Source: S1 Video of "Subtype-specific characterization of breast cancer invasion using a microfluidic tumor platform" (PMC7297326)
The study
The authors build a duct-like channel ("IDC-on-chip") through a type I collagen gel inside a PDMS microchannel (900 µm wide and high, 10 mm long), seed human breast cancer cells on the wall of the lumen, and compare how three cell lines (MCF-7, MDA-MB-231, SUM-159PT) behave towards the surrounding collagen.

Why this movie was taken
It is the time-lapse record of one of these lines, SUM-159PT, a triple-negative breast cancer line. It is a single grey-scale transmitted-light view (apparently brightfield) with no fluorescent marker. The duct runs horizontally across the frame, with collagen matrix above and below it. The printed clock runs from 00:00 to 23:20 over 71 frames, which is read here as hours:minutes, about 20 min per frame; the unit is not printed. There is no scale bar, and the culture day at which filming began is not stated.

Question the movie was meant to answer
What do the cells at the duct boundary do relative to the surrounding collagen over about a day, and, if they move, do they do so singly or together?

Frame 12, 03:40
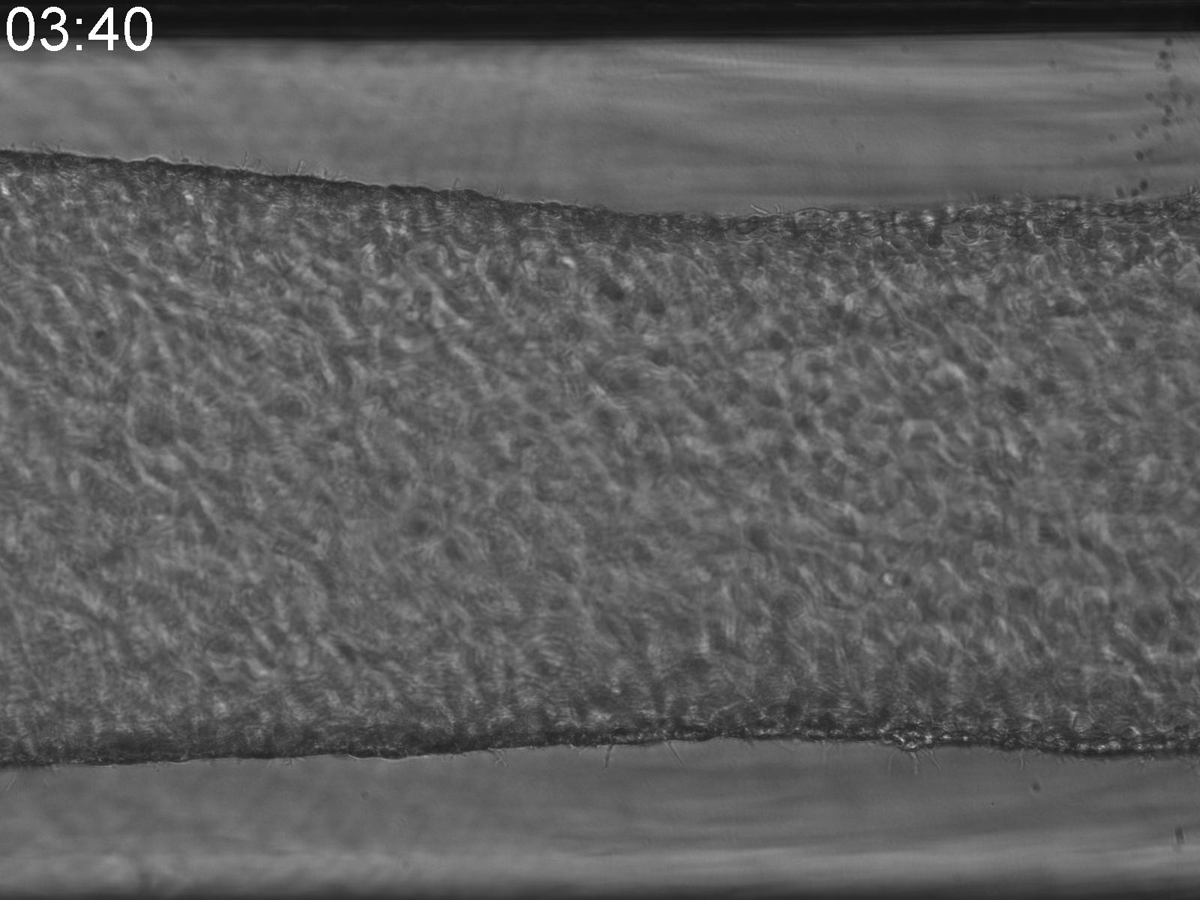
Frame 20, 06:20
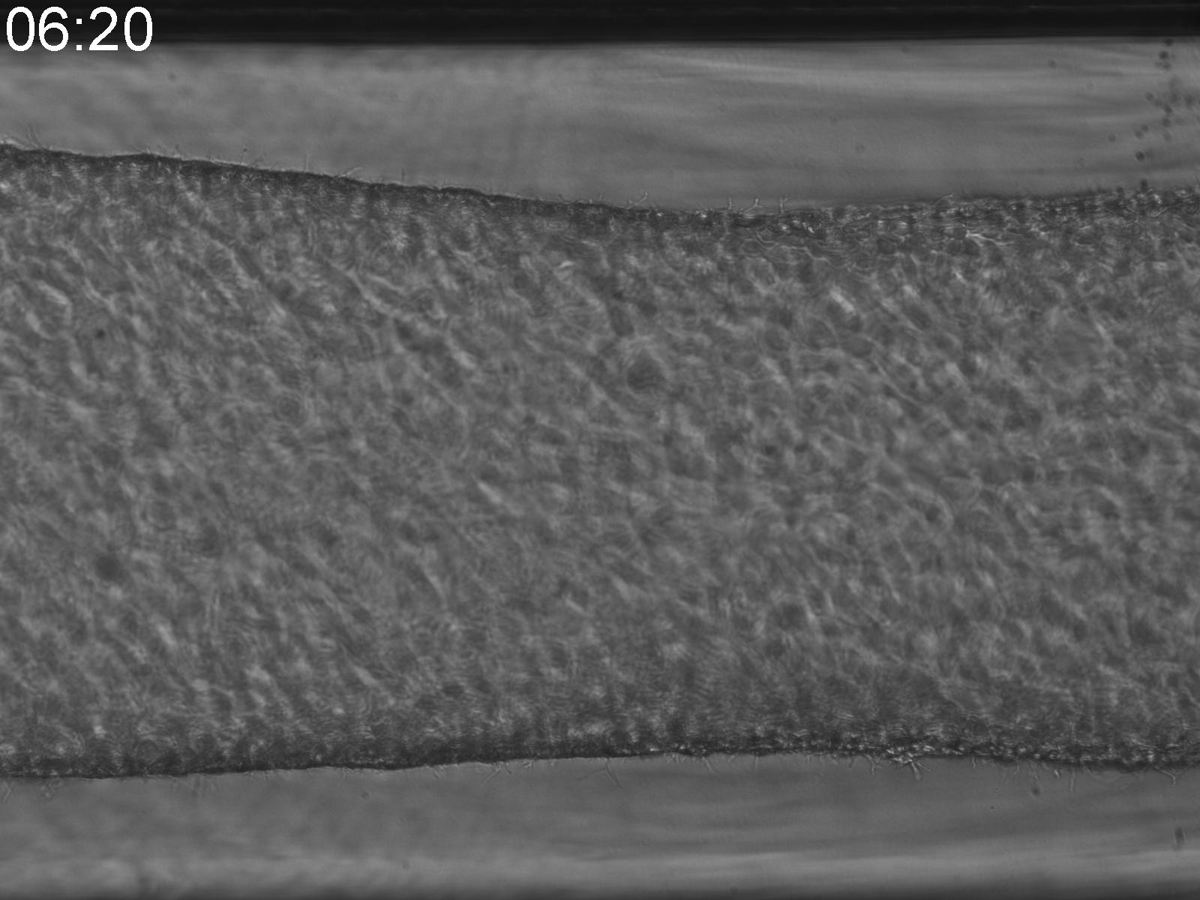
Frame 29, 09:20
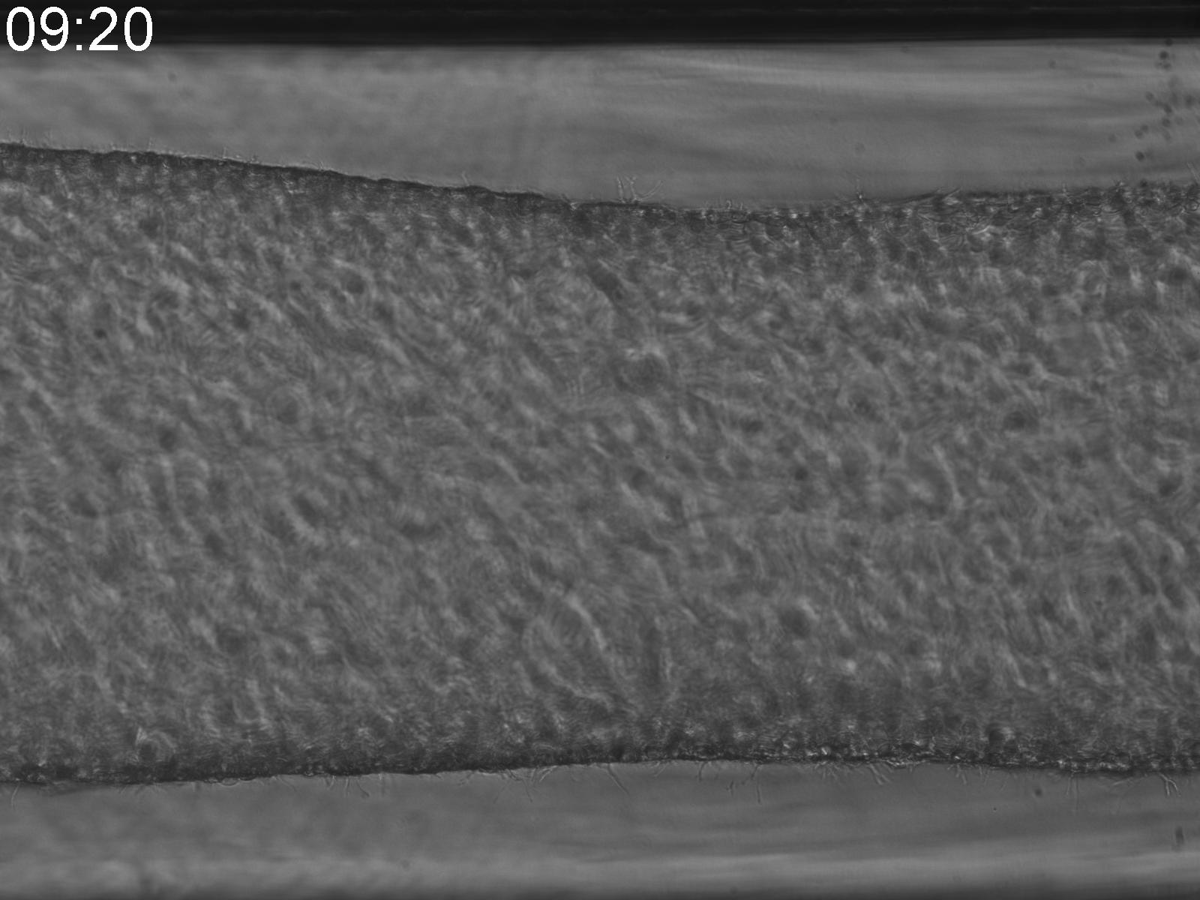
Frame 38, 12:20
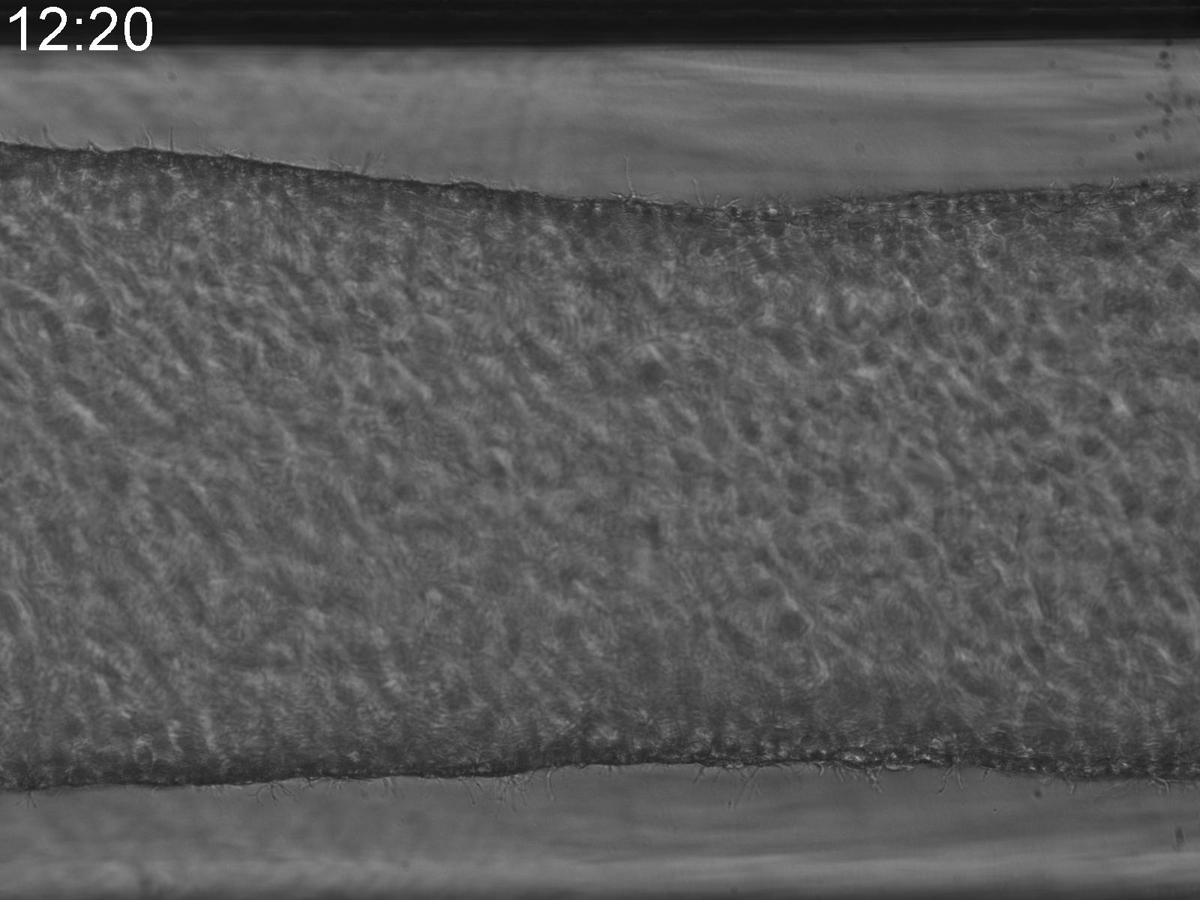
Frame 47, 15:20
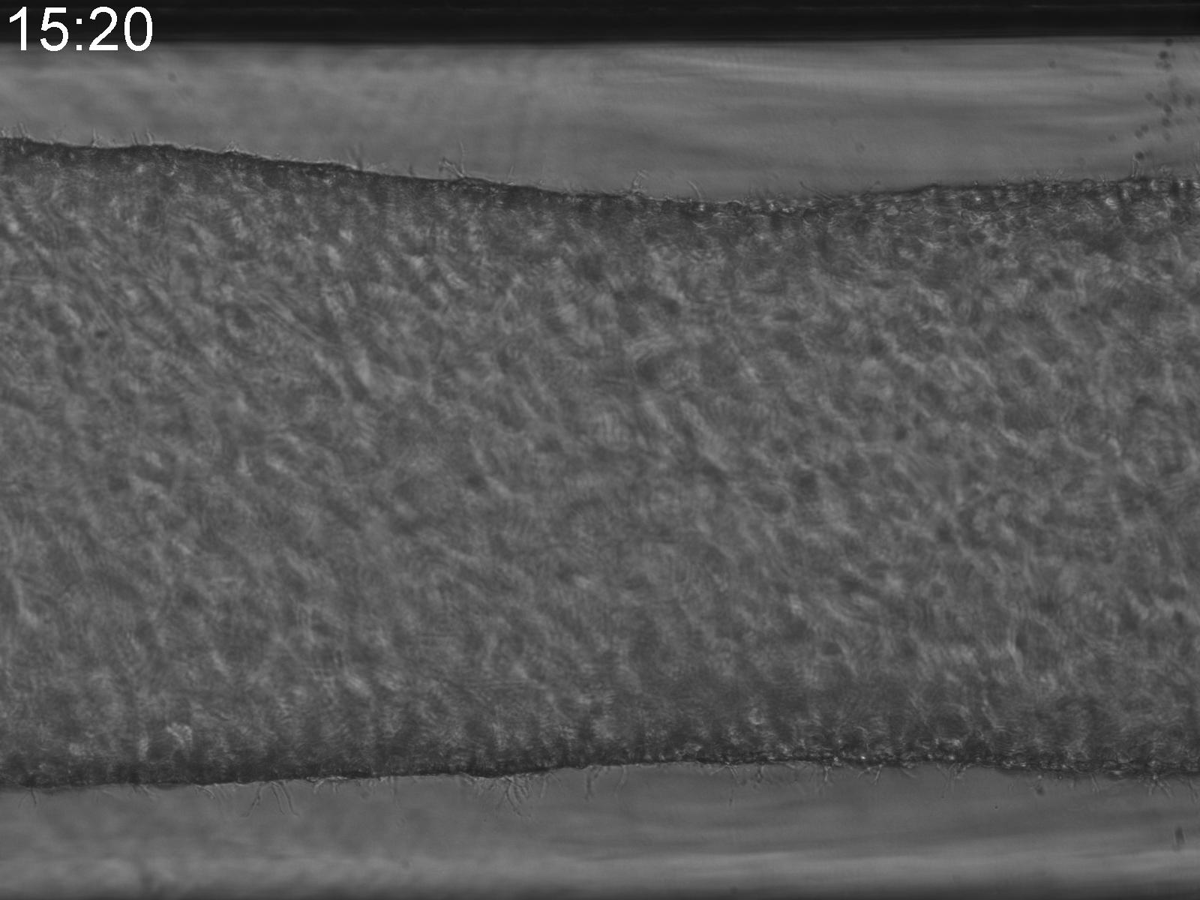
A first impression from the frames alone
Two phases: outward wall displacement comes first, and the deepest protrusions appear only after it stalls. Seen and measured in the notes: most of the later duct widening falls between 03:40 and 12:20 and then nearly stops. The lower-wall tuft forms at about 10:20-12:20, and its tip grows from about 40 to 75-80 µm between 15:20 and 18:20, when the wall is almost still. Long protrusions therefore do not drive the main expansion. Inference: the lining may first compress the gel, and the denser, stiffer collagen at the border may then give integrins better grip. Alternatively, a wall moving outward could simply engulf young spikes, so they can look long only once it stops. A slow maturation programme unrelated to gel compression is also possible. The order is clear, but a causal link rests on one duct.

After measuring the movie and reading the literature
Tumour duct widens early; longest protrusions come later
A tube lined with breast cancer cells widened mainly between about 4 and 12 hours and most of its border carried longer protrusions afterwards, but they lengthened gradually throughout, with no general switch when the wall slowed and no sign that the wall had first squeezed the gel.

What cannot be tested comes first. There is one duct and no second movie, and the tests the causal claim needs (beads in the gel, collagen imaging, halting the widening) do not exist here. The partial tests I could run went against the claim.

The first reader proposed two phases for this SUM-159PT duct: the wall moves out and stalls, then the deepest protrusions appear, perhaps because the lining squeezes the gel and gains grip.

The order is there. After drift correction the duct widens from about 558 to 592 µm between frames 13 and 37 and by only about 10 µm in the last 11 hours. Protrusions are longer in frames 47-71 than in frames 12-38 in 35 of 42 border bins. In one lower tuft they rise from about 40 to 75 µm between frames 43 and 55.

A switch is not there. Wall speed falls gradually and the upper wall keeps creeping. Protrusions start in the early hours, multiply while the wall moves, and one about 40 µm long exists by frames 26-28. Length grows faster after frame 38 in only 24 of 42 bins, significant on neither border. In gel coordinates, tips advance faster after frame 38 in only 16 of 42 bins. I first read the lower border as constant tip speed; that holds only for its five deepest bins, with a wide interval, and not without the tuft. Upper tips slow down. The single tuft does accelerate, so a local maturation step remains possible.

Compression fares badly but is not excluded. Of three usable specks, two moved less than 1 px towards the duct and one moved 1.4 px outward, while the wall advanced 17-20 px; I estimate roughly 10 px or more for a uniformly squeezed layer. Their depth is unknown. Places that widened more did not later carry longer protrusions (rho 0.06 and -0.14). Pure engulfment also fails, because late tips lie deeper in the gel than early ones, although the wall did nearly reach the early tips of the tuft region.

How the edge moves (spreading, layering, degradation) is untested. The paper plots longer sprouts from day 1 to day 3 and cites this video for collective invasion; I found no widening or order of events in it. The nearest opened study, PMC13768457, describes compaction before dominant protrusions in MDA-MB-231 spheroids. What is left as new is a modest time course in one duct.

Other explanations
1. Compression first, then better grip on stiffened collagen (the first reader's lead): about 8%. The needed tests (in-gel beads, collagen reflectance, stopping the widening) cannot be run. Partial tests go against it. Of 3 usable specks, 2 lower ones (38 and 56 px from the wall) moved -0.7 and -0.8 px, towards the duct, while the wall advanced about 17 px; 1 upper one (32 px away) moved +1.4 px outward while its wall advanced about 20 px. A uniformly compressed layer would carry them roughly 10 px or more (my estimate). Deeper texture followed the chip to about 0.2 px up to frame 38. Widening does not predict later length (rho 0.06 and -0.14, 27 bins per wall). Speck depth is unknown and the +1.4 px is in the compression direction.
2. A specific maturation step after the stall: about 20%. For: the tuft's surge and the paper's day 1 to day 3 rise. Against: no acceleration across bins.
3. Pure engulfment, i.e. early tips just as deep and then overtaken: about 7%. Against: late tips are deeper in gel coordinates (deepest lower tip 44 px at frame 14, 69 at frame 38, 105 at frame 70).
4. Drift, focus or illumination: about 5% for widening after frame 12; it may explain much of the jump in frames 1-4.

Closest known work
Nearest: PMC13768457 (opened at search passages): in MDA-MB-231 spheroids compaction precedes invasive protrusions (9/9 spheroids with aggregates), protrusions extend, retract and merge, and matrix moves inward. Same: a tissue-scale rearrangement before dominant, dynamic protrusions. Differs: compaction rather than widening, spheroid rather than duct, another line.
PMC11665421 (opened): spheroid radius in collagen with onset delay, expansion rate tied to MMP1, plateau near 20 h for MV3. Differs: spheroids; boundary and protrusions not put in order in the passages read.
PMC9110550 (opened): cells push narrow collagen tracks wider and pull wide ones narrower; single-cell scale, MMP inhibited.
PMC7854660 (opened): collagen pulled towards spheroids and degraded near strands.
PMC4305264 (opened): viscous-finger DCIS duct; no widening time course in the passages read.
PMC10350096 (abstract only): externally imposed compression alters spheroid invasion.
Left as new: only the time course of early duct widening, slowing while protrusions keep lengthening, in one SUM-159PT duct.

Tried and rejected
My own first reading, constant tip speed in gel coordinates, was tested by bin and bootstrap and narrowed: it holds only for the five deepest lower bins including the tuft, with a wide interval, and not for the upper wall. First speck tracking jumped and was redone. Two detectors missed thin tips; the stricter one gave five-deepest tip speeds of 1.6 then 1.6 µm/h (lower) and 2.0 then 1.2 (upper). The ridge filter was checked by eye on stabilised strips; bins with dust or specks and the badly traced upper edge (x above 760) were dropped in a check. Most upper 'specks' follow the camera (outward shift equal to the drift) and are dust; one at x 723 is ambiguous (3.9 px at frame 29) and not used. The speck at x 363 is dust too. The sharp lower speck drifts 3 px towards the duct by frame 71, cause unknown. Neighbouring bins are not fully independent, so p values are only a guide.

